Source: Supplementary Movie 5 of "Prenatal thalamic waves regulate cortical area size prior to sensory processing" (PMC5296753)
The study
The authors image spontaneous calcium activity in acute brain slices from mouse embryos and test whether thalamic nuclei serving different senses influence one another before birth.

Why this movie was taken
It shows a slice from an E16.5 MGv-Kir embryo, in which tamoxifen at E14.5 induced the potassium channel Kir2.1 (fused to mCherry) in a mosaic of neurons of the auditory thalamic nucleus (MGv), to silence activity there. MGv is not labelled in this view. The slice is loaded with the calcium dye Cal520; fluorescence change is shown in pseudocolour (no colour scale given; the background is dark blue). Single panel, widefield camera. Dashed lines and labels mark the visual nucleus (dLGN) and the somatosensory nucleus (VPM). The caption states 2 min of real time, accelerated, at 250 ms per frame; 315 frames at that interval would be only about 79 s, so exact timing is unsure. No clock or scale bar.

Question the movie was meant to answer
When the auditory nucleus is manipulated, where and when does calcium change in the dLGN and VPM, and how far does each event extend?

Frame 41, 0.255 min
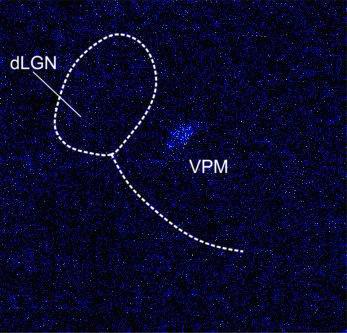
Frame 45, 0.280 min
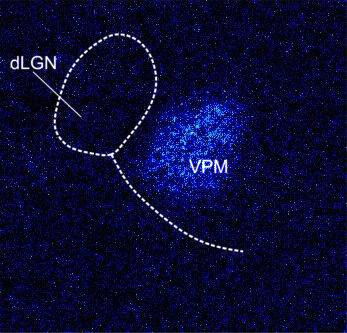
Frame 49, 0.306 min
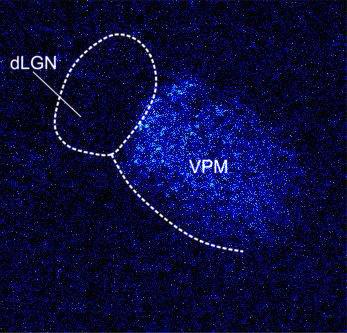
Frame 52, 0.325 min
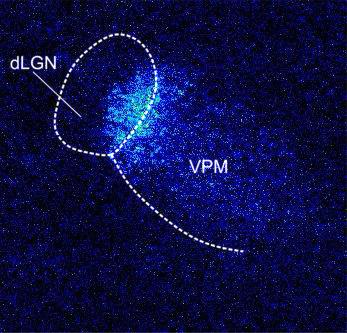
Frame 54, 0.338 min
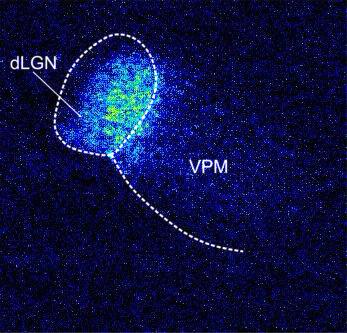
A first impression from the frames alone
The single crossing is amplified: a dim VPM wave triggers a much stronger, nucleus-filling dLGN response. Frames: a dim VPM wave reaches the border by frame 49. dLGN neurons along the border are lit by frame 52, and by frame 59 essentially the whole dLGN is several display steps stronger than VPM ever was, while VPM is almost back to baseline. Passive leak or blur should weaken with distance, so dLGN neurons probably regenerate the event. The dLGN then looks all-or-none: it fills completely here and shows no coherent response to five other VPM waves. Inference: the dLGN may act as a high-threshold, high-gain follower of VPM. The higher signal could partly come from better dye loading or a lower resting fluorescence in the dLGN.

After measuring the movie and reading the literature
Visual thalamus fires fully after weak somatosensory wave
In one fetal mouse brain slice, one dim calcium wave of six from the touch nucleus set off a brighter wave filling the visual nucleus, while the other five had already faded near the border, so the visual nucleus's own threshold was not tested.

What cannot be tested comes first. These files hold no resting fluorescence, no raw dF/F0, no graded stimulation and no drugs, so threshold, gain and mechanism stay inferences.

What the movie shows is real. Of six waves in the somatosensory nucleus (VPM), one crosses: it reaches the visual nucleus (dLGN) at frames 50-51 and fills it by frames 55-58 as VPM fades. In recovered display units dLGN rises 0.469 and VPM 0.073, a ratio near 6.5. Onset moves continuously and strength does not fall with distance, so dLGN cells probably regenerate the signal; the paper's TTX and carbenoxolone results agree.

The other five waves gave no coherent dLGN signal (strips 0.001-0.004), although up to 0.7% of dLGN pixels passed 0.03 in one of the four tested by pixel. This looks like an all-or-none dLGN. But five of five failed waves were already down to 28-41% of their core strength 12-22 px outside the border, while the crossing wave held 78% there before the dLGN lit. The dLGN did not receive equal inputs, and one crossing cannot define a threshold. Failed waves were also weaker in the VPM core, so a special border zone is not proved either. Movies 2 and 6 show little border dimming, but their measured waves all crossed.

High gain is not general. dLGN is brighter in four of four main events of the embBE movie (1.4-1.7) but dimmer in both control movies (0.69, 0.85). In the paper's MGv-Kir dF/F0 traces I read about 1.9. So some difference survives normalisation, but the sixfold contrast belongs largely to this slice and display. Dye alone does not explain one VPM patch that reached 0.37 in another event.

A caution for timing: the background pattern steps near frames 112, 163, 205 and 255 but not at four control frames (the steps at 163 and 205 are partial). The file seems to join several stretches, so most intervals, and with them refractoriness and frequency, cannot be read. The crossing lies within one stretch.

The paper reports shared and VPM-only waves from this movie and plots tall dLGN peaks and flat failures in Fig. 4b. One contour there may enter the dLGN partly, against strict all-or-none. A reviewer asked what sets wave borders. The nearest other paper opened describes hindbrain waves that cross the isthmus only sometimes.

Verdict: observation confirmed in one of one crossings; regeneration likely; high-threshold, high-gain follower not established. What is left as new is the weakening of five failed waves before the border, in one slice, cause untested.

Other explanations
1. dLGN as high-threshold, high-gain follower (about 12%). For: full response 1 of 1, none in 5 of 5. Against: the 5 failures did not bring equal input to the border; only one crossing; gain absent in 2 of 2 control movies. A threshold at the interface cannot be separated from one inside dLGN.
2. Border bottleneck in VPM (about 25%; compatible with the best explanation). For: border/core ratio 28-41% in 5 failures, 78% in 1 crossing; half-maximum front about 4 px per frame over the last 30 VPM px against about 17 in dLGN. Against: failed waves were also weaker in the core, so this may be overall strength, origin or direction; dLGN glow delays half-maximum near the border; the speed step is only about 1.5-2.5 fold in Movie 6 and absent in Movie 2; border amplitude hardly dips in Movies 2 and 6, though those waves all crossed.
3. Dye, F0 or depth explains the whole contrast (about 25%). Against: bright VPM patch; Fig. 4b dF/F0. Cannot be excluded.
4. dLGN refractory after its one event. Testable only for the second wave (44 frames later, same stretch), about 10%; later gaps cross joins. Against: Movie 6 dLGN refires fully about 38 file frames after an event, in another genotype.
5. Coincidental dLGN event (under 5%): continuous onset map.
6. Saturation, drift, blur or a join making the event (under 5%).

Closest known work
PMC5296753 (opened, source): nearest. Same crossing, VPM-only failures and unequal dF/F0 peaks are plotted. Left as new: failed waves weaken before the border (5 of 5 here), and the file seems joined.
PMC5209361 (opened, passages): embryonic hindbrain waves invade the midbrain across the isthmus only in a stage-dependent proportion, with graded events. Same kind (unreliable crossing of a brain boundary); different tissue and transmitter.
Not opened: PMC9988258 (attempt failed, no calls left; abstract in a check, embryonic retinal waves and gap junctions); PMC5874259 and PMC12089142 (abstracts, a check, source-sink mismatch in heart); PMC5059133 (abstract, a check, cortical feedback amplification in neonatal rat visual system).

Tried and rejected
- Graded dLGN response to failed waves: none in 5 of 5 by strip (0.001-0.004, null 0.001-0.002); the same strips detect the crossing at 0.04-0.7. A signal below the display floor could be hidden.
- Whole-nucleus subtraction for the second wave: unusable, dLGN still decaying; replaced by a fitted decay.
- Refractoriness for all failures: not testable across joins.
- Kir leak into VPM: Supplementary Fig. 5b reports none.
- Wave frequency from this file: rejected because of the joins.
- Literature: six searches found no other dLGN-VPM wave amplitude report; they match only titles and abstracts of open papers.
- Not run for lack of calls: failed-wave border profile in Movie 6 (a small VPM rise near file frame 75 has no obvious dLGN partner), Movie 4 traces, wave origin against crossing.

